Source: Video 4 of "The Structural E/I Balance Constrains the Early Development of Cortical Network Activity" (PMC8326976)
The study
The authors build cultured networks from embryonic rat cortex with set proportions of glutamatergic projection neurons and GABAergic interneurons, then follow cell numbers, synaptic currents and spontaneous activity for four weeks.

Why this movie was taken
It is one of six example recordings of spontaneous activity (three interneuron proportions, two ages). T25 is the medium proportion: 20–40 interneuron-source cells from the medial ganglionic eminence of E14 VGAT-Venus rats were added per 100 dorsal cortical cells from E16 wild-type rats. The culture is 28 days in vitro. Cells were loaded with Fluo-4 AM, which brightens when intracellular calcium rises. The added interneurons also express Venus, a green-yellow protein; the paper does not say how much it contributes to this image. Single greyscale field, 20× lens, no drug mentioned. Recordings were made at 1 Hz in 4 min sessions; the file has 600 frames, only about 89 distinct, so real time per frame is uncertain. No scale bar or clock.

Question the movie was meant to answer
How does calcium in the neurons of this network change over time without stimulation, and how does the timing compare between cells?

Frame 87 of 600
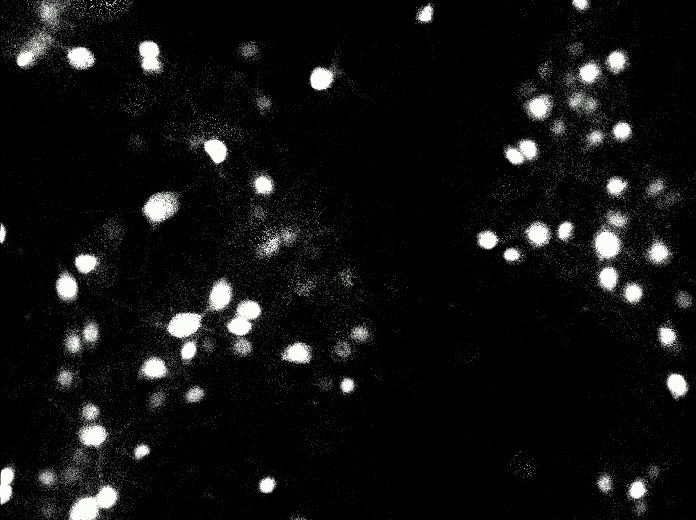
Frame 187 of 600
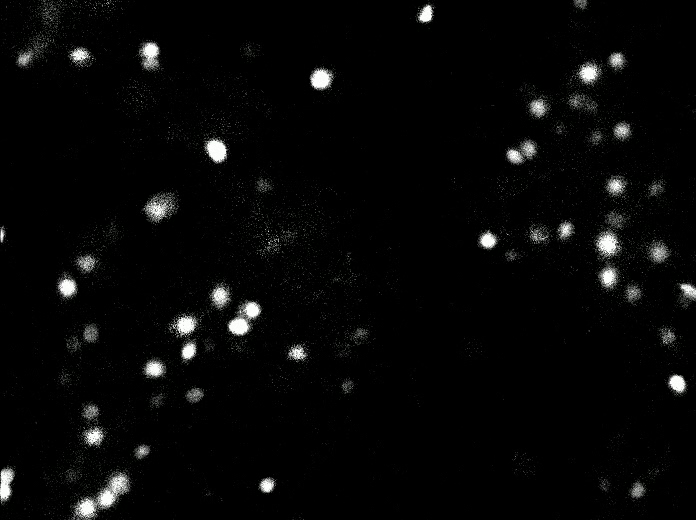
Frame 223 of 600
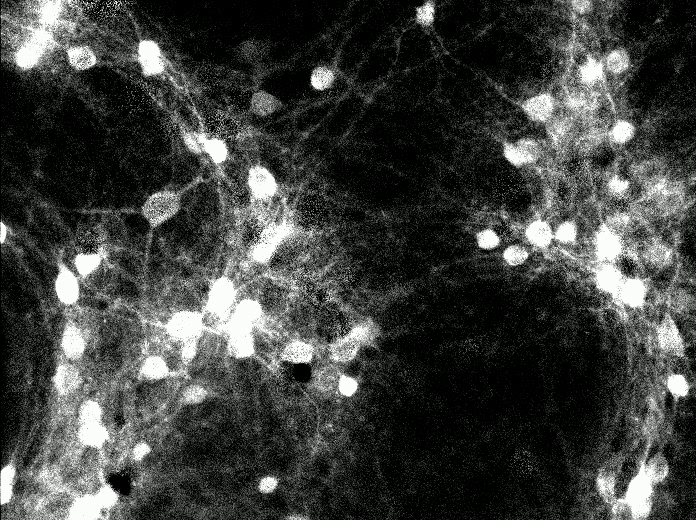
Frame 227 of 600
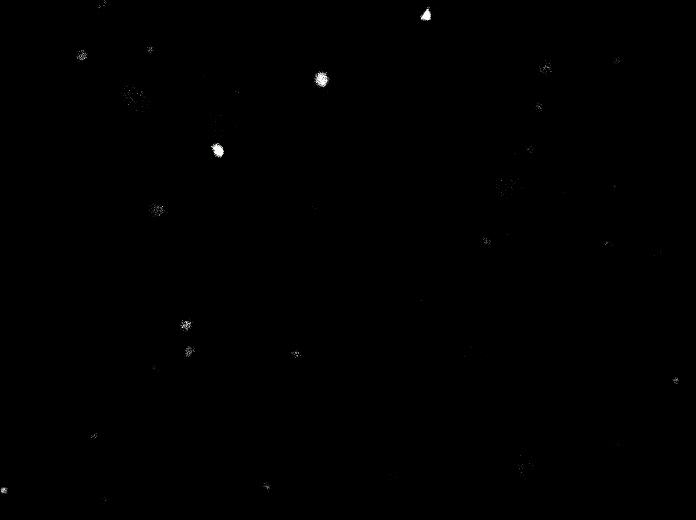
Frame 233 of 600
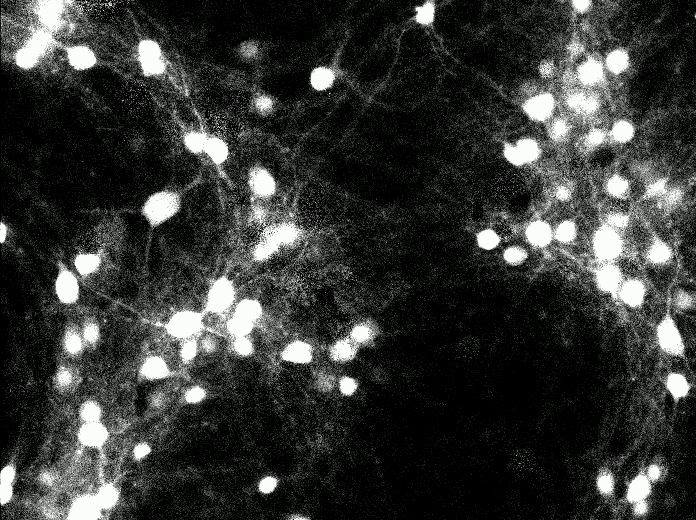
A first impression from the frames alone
The same three neurons lag behind in shared bursts, hinting at a fixed recruitment order. Seen: when calcium has stopped rising almost everywhere (227), these three somata stay bright, and they are among the cells that linger at 251. In the weaker or later-sampled bursts at 108 and 187 they are saturated while many others are dim. In the rim-only image at 50, at least two of them are faint or nearly absent while the central cluster already has clear rims, and at 223 one is dimmer than the clustered cells. Known: images 1 s apart cannot time a single recruitment, but a stable rank across many bursts sampled at random phases can reveal order. Inference: these sparsely neighboured cells may be recruited late, keep firing longest, or load calcium slowly. The notes treated order as unresolved and lingering as a sampling effect; the repeated identity suggests a real ordering.

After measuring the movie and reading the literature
Same neurons brighten last, mainly at the centre
After shared bursts in this neuron culture the same cells are usually the last to stop brightening, but only the middle of each cell body is late, which suggests calcium reaching the nucleus slowly rather than neurons joining the burst in a fixed order.

The first reader was right that the same neurons are late in many bursts. The list probably reflects where inside a cell calcium is still rising, more than the order in which cells join.

What cannot be tested comes first. There is no nuclear stain, spike recording or cell label, and each frame shows only the increase since the previous second. 'Late' means still brightening. The nucleus and diffusion are inferred.

Among 70 somata, in 14 samples directly after large rises, the three named cells were above threshold 14, 12 and 12 times and ranked 2nd, 1st and 6th. All cells kept similar ranks (mean correlation 0.73, shuffled maximum 0.046). This holds in the 6 samples best separated from earlier bursts (0.81). The observation is real, but not special to isolated cells: crowding predicts nothing, while large or strongly responding cells tend to be late. After correcting for both, A remains first but B and C drop to 21st and 22nd.

The late signal sits in the middle of the soma. Where values were not saturated, rim and centre rose about equally at the onset sample; one second later the rise was confined mainly to the centre, in 91 of 91 cell-events from 7 bursts. Firing that simply lasted longer should lift the rim too. Cell C has a rim of average or greater strength early and a late centre, so late recruitment does not fit it.

One result weakened my argument. Hollow rims that fill a second later look like delayed nuclear filling, but full reversal was common in only 4 of 14 pairs, and strongly hollow frames follow recent activity. Their dark centres may still be falling from the previous burst. Slow centres explain both, but a delayed onset is not proven. A thick soma under a black cut-off could also contribute.

Nuclear calcium trailing cytoplasm is known in cultured hippocampal neurons (PMC9795003), though another study found near-synchrony at slow sampling (PMC1950097). What is left as new is the repeatable ranking between cells. It recurs in 2 of 5 other movies, from T05 and T45 cultures; three lacked enough late samples. The paper's Image_1 to Image_6 plot counts of active cells, with brief tails, but not which cells form them.

A remains odd: alone above threshold in 5 post-burst samples, as no other cell ever was. For A and B, whose early rims are faint, late or prolonged firing is not excluded. Faster imaging with a nuclear marker, or recording from A, would decide.

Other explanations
1. Fixed recruitment order. For: rank conserved; A and B rims faint in rim-type frames; rim rank in those frames conserved (rho 0.82). Against: 1 of the 3 named cells (C) has an average or stronger rim early; across 70 cells lateness is unrelated to early rim (-0.10, p 0.42) or isolation. Stable rim brightness would also give a stable rim rank. Those frames all follow recent bursts, so they time onset poorly. About 15%.
2. Longer firing in these cells. It should raise rim as well as centre, but the late signal was centre-weighted in 91 of 91 cell-events. A small rim rise masked by falling signal cannot be excluded. About 10%.
3. Size, brightness and clipping only. Contributes substantially (rho 0.72-0.81) and explains most of B and C's extremeness. A thick centre plus a black cut-off could make a small late patch without any centre lag; hollow frames argue against this alone, but they are confounded by recent bursts. Residual rank stability 0.84 argues against it, with imperfect correction because amplitudes saturate. About 5% alone.
4. Drift or duplicated frames: excluded.
5. Venus-positive identity: untestable here.

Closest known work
Nearest: PMC9795003 (opened). Same: in cultured neurons calcium rises in dendrites, then beneath the membrane, centre and last the nucleus. Differs: evoked responses, Fura-2, hippocampus, no ranking between cells. New here: the cell-by-cell lateness rank repeats across spontaneous network bursts.
PMC1950097 (opened): Fluo-4, bicuculline bursts; calcium enters the nucleus freely, nearly synchronous at 0.6 Hz; partly contrary; no ranking.
PMC3704672 (opened): cortical cultures on electrode arrays with consistent leader sites and activation orders; true fixed order is known, but by spikes and for early sites.
PMC1885971 (listing only): slower peaks deeper in large snail neurons.
PMC8326976: source paper, read in part by keyword.

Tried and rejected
Isolation as predictor: no relation. Drift and duplicates: excluded. Size and amplitude as sole cause: rank survives, correction imperfect. Late rank as recruitment order: does not follow early rim. My own stronger claim that hollow rims prove a delayed centre at onset: narrowed, since hollowness depends on a recent burst. Videos 1, 3, 6: too few late samples. Searches for late-recruited identified interneurons or cell-to-cell nuclear lag: no direct match.

